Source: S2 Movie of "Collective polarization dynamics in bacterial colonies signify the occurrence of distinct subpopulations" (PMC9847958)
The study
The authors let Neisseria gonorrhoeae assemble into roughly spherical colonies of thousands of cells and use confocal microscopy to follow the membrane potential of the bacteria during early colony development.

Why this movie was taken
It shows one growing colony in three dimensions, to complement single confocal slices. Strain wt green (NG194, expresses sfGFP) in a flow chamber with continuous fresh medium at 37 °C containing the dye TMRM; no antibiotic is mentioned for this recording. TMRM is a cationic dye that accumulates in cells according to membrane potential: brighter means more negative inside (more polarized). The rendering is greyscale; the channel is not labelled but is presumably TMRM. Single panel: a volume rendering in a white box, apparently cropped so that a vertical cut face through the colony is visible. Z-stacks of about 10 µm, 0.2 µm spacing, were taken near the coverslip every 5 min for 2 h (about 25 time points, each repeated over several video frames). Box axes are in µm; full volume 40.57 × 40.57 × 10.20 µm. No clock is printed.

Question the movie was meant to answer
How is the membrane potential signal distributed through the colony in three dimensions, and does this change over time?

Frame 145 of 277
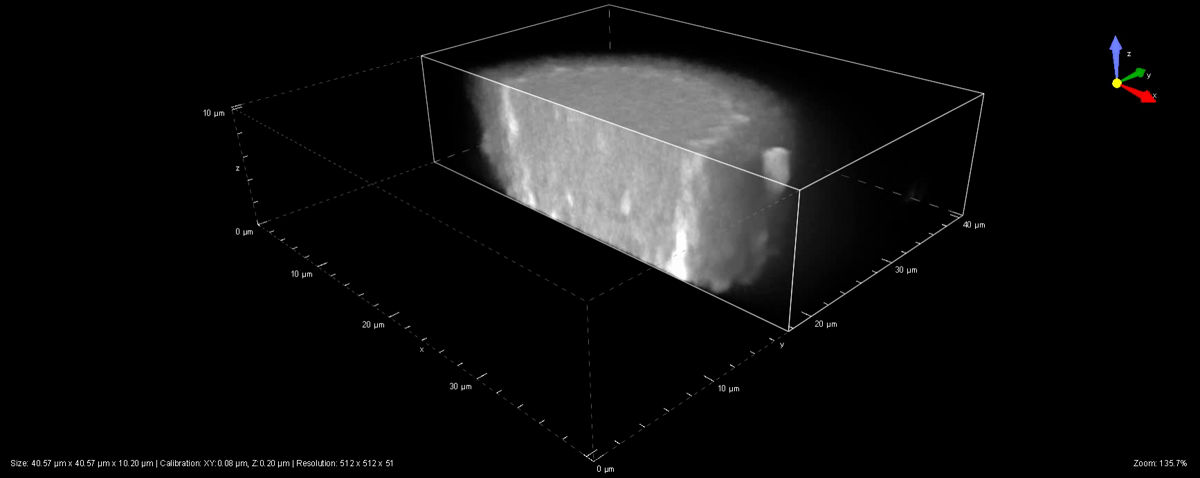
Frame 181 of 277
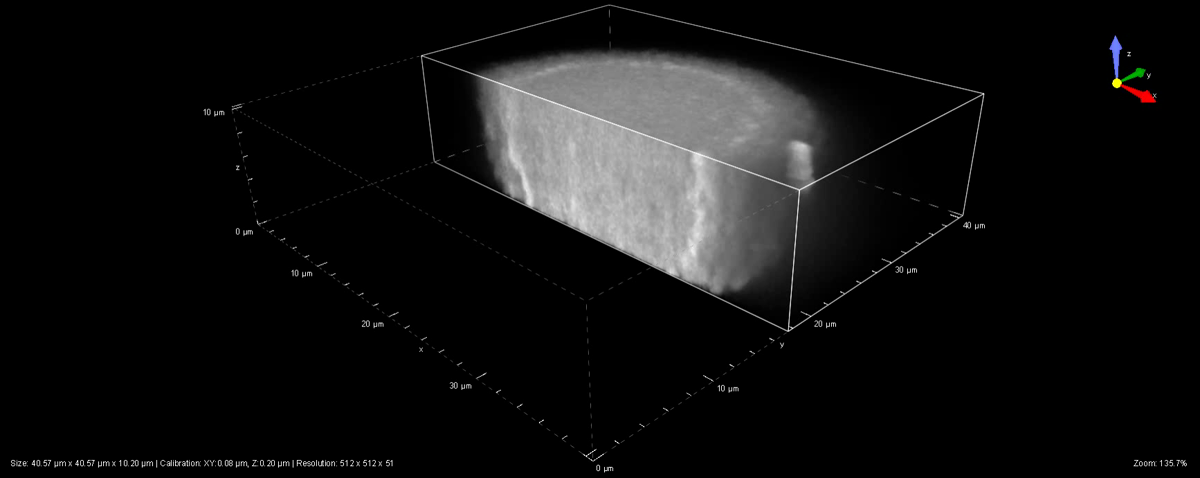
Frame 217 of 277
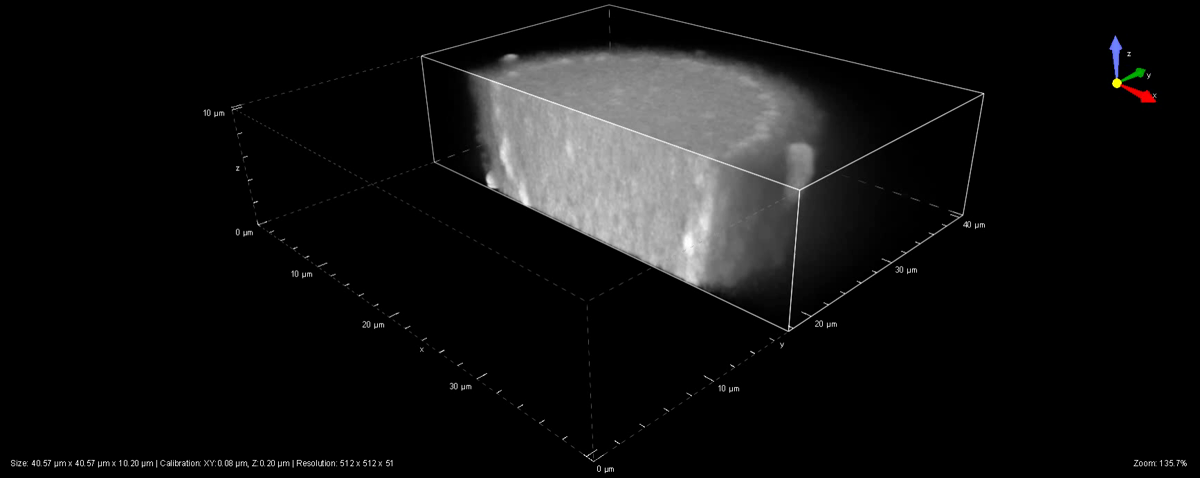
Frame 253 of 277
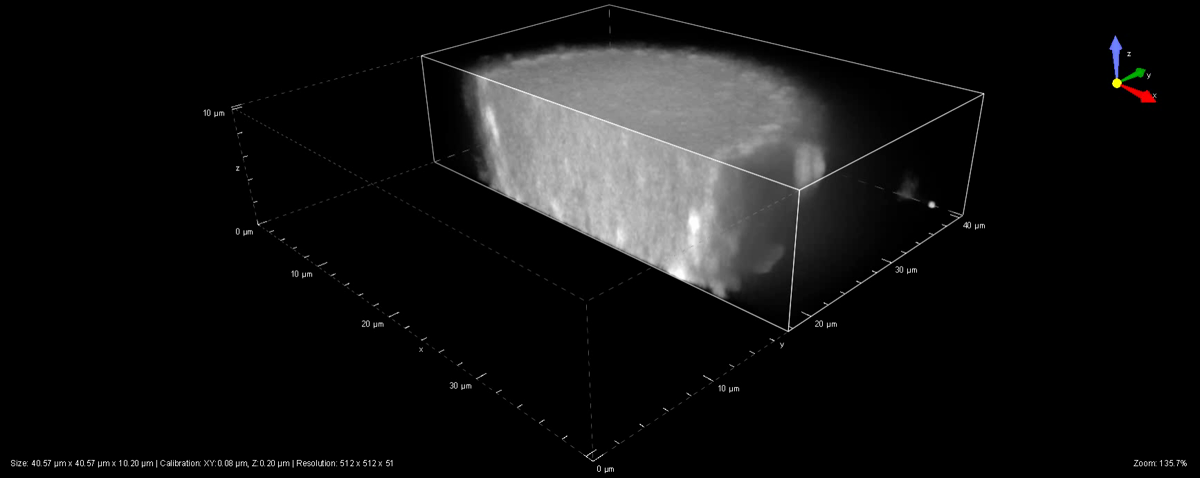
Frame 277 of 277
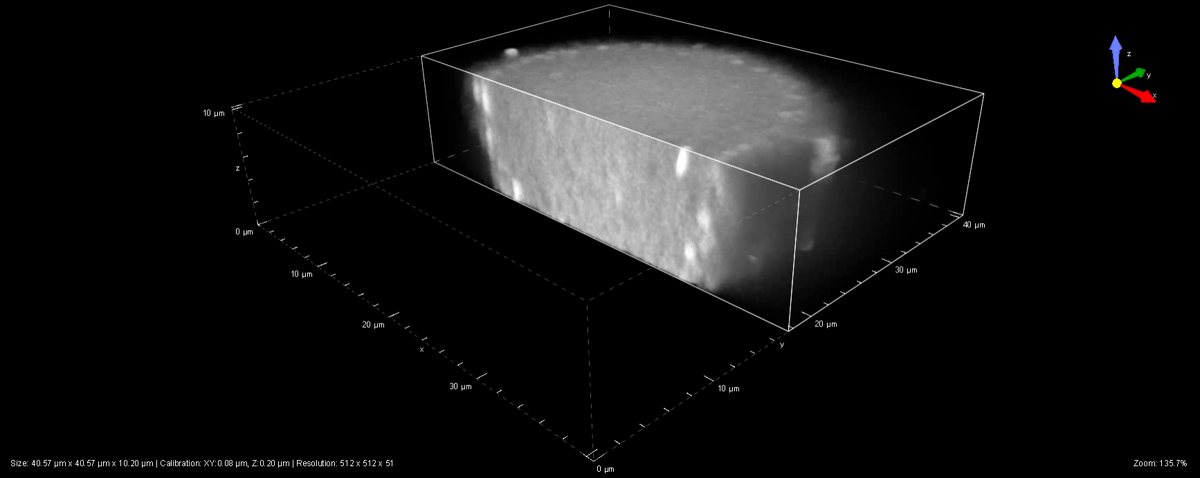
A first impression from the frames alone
The hyperpolarized shell survives although the front has almost stopped. Seen: after about 60 min the front advances only a little, yet the bands and arc persist to the end, patchy and with changing bright cells. Inference: if each cell made one brief pulse as the front passed, a front slowed about tenfold should leave a much thinner or vanishing shell. Its persistence suggests that peak voltage depends continuously on local conditions (highest at an intermediate supply level), that cells at the boundary fire repeatedly, or that growth and mixing keep feeding new cells into it.

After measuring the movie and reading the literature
Bright shell persists after its front slows
In gonorrhoea-bacteria colonies a thin layer of extra-polarized cells stays about as wide, and about as bright relative to its surroundings, when its outward movement slows two- to five-fold, so it looks like a state set by local conditions rather than one short pulse per cell, close to what the authors already propose.

When a gonococcal colony grows large enough, a shell of extra-polarized cells starts at its centre, moves outward and slows below the surface. The first reader asked why the shell remains when it hardly moves: one brief pulse per cell should leave little shell behind a slow front.

Two tests that would settle the mechanism could not be run: no single cell can be followed in the stalled shell, and oxygen was not mapped. What follows concerns the population only.

The observation holds. In the three-dimensional movie (one colony) the bands persist to the end while front speed falls from 0.18 to 0.04 um/min. That is about five-fold; tenfold holds only against the first step, and the front still creeps. One stack is nearly a repeat.

The better test is S3, single slices of several colonies. In 3 of 3 measurable colonies, comparing slowest with fastest time points, speed fell to 0.21, 0.19 and 0.54. Shell excess relative to the interior stayed at 0.98, 1.01 and 1.03. Un-normalized it fell to 0.75, 0.78 and 0.87, as the whole colony dimmed to a similar degree. A simulated one-pulse shell falls to 0.20-0.31 in the first two colonies and 0.50-0.59 in the third, under all 27 settings tried. So one fixed pulse per cell fails with either measure, but 'unchanged' is true only after normalization. Some results lean the other way: one colony's shell narrows as it slows, another loses some normalized excess late, and the authors' correlation bands weaken or narrow by +60 min.

The explanation I favour is that voltage follows local supply, probably oxygen. That is inferred, but the authors' experiments agree: the shell re-forms soon after a solvent shock, oxygen scavenging gives a late-type rim in minutes, nitrite prevents the transition, and two protein-synthesis inhibitors reverse the shell. Whether cells hold the state steadily, fire repeatedly or are partly replaced remains open; bright-spot turnover does not separate these.

Most of this is in the paper. It states that the shell becomes stationary, plots the plateau over 20 colonies and explains it by a critical oxygen level with a narrow range. Left as new is the comparison of excess with speed, in three colonies of one movie. A preprint on other bacteria shows hyperpolarization still rising one hour into low oxygen, which fits.

A caution: in the three-dimensional movie the core brightens when the shell appears, whereas S3 cores dim, so its grey levels should not be read as voltage.

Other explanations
1. One fixed-duration pulse per cell, front supplying fresh cells: rejected in 3 of 3 S3 colonies under every setting tried. A pulse that lasts longer at later, slower stages is not rejected, but that already means duration depends on conditions. Probability 0.05.
2. Repeated firing at the boundary: needs cell tracks at 1 min or faster; not run, not possible here. Single-cell events of 1-2 min exist in young colonies (Fig ii, text), but the paper says they disappear after the shell passes. My turnover test does not favour it. Probability 0.25.
3. Growth and mixing replace cells in the shell: authors estimate growth flow 4-5 times slower than the travelling shell and reshuffling slower than the transient. At the late speeds of 0.03-0.05 um/min that comparison no longer excludes some replacement. Probability 0.15.
4. Resolution floor: FWHM near 2.3 um is about two cells, so width alone is weak; integrated excess is insensitive to blur. Probability 0.05.
5. Rendering: S3 is single-slice, so the effect is not a rendering product. In S2 the core jumps from 121 to 188 at 30 min and stays 173-183, while S3 cores dim. Unexplained; both lasers were used for the stacks and the channel is unlabelled.
The probabilities overlap: 2 is one form of local control.

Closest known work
Nearest: PMC9847958 (source, opened): same stationary shell and same local-oxygen explanation. Left as new: only the test that shell excess does not scale with front speed (3 colonies, 1 movie).
PMC13692229 (opened in passages; preprint, B. subtilis and three other species): a 2 h drop to 1 % oxygen hyperpolarizes cells, peaking after 1 h in B. subtilis and reversing within 30 min of restoration; size scales with electron-acceptor deprivation. Same: long-lasting, graded response to low oxygen. Differs: imposed oxygen steps, no stalled internal shell, not gonococci.
PMC11928028 (abstract in search only, E. coli biofilms): light-triggered events, different trigger.

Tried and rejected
S2 peak search without windows lost the left band after 75 min; the windows in a check were placed by eye, so S2 positions are supportive only. First S3 edge threshold included halo; replaced. Automatic peak finding gave false positions in B and C before a shell existed; tracking was then seeded at 40, 70 and 90 min. The pulse control in my first version used an assumed, not measured, blur; a 27-setting sweep replaces it. Normalized excess alone hid an un-normalized fall of 13-25 %, now reported. Speed in A is not monotonic (0.04 at 115 min, then up to 0.11 at 135 min), so I ranked by speed, not by time. Spot turnover could not show repeated firing. Time points within a colony are not independent, so intervals are only descriptive.

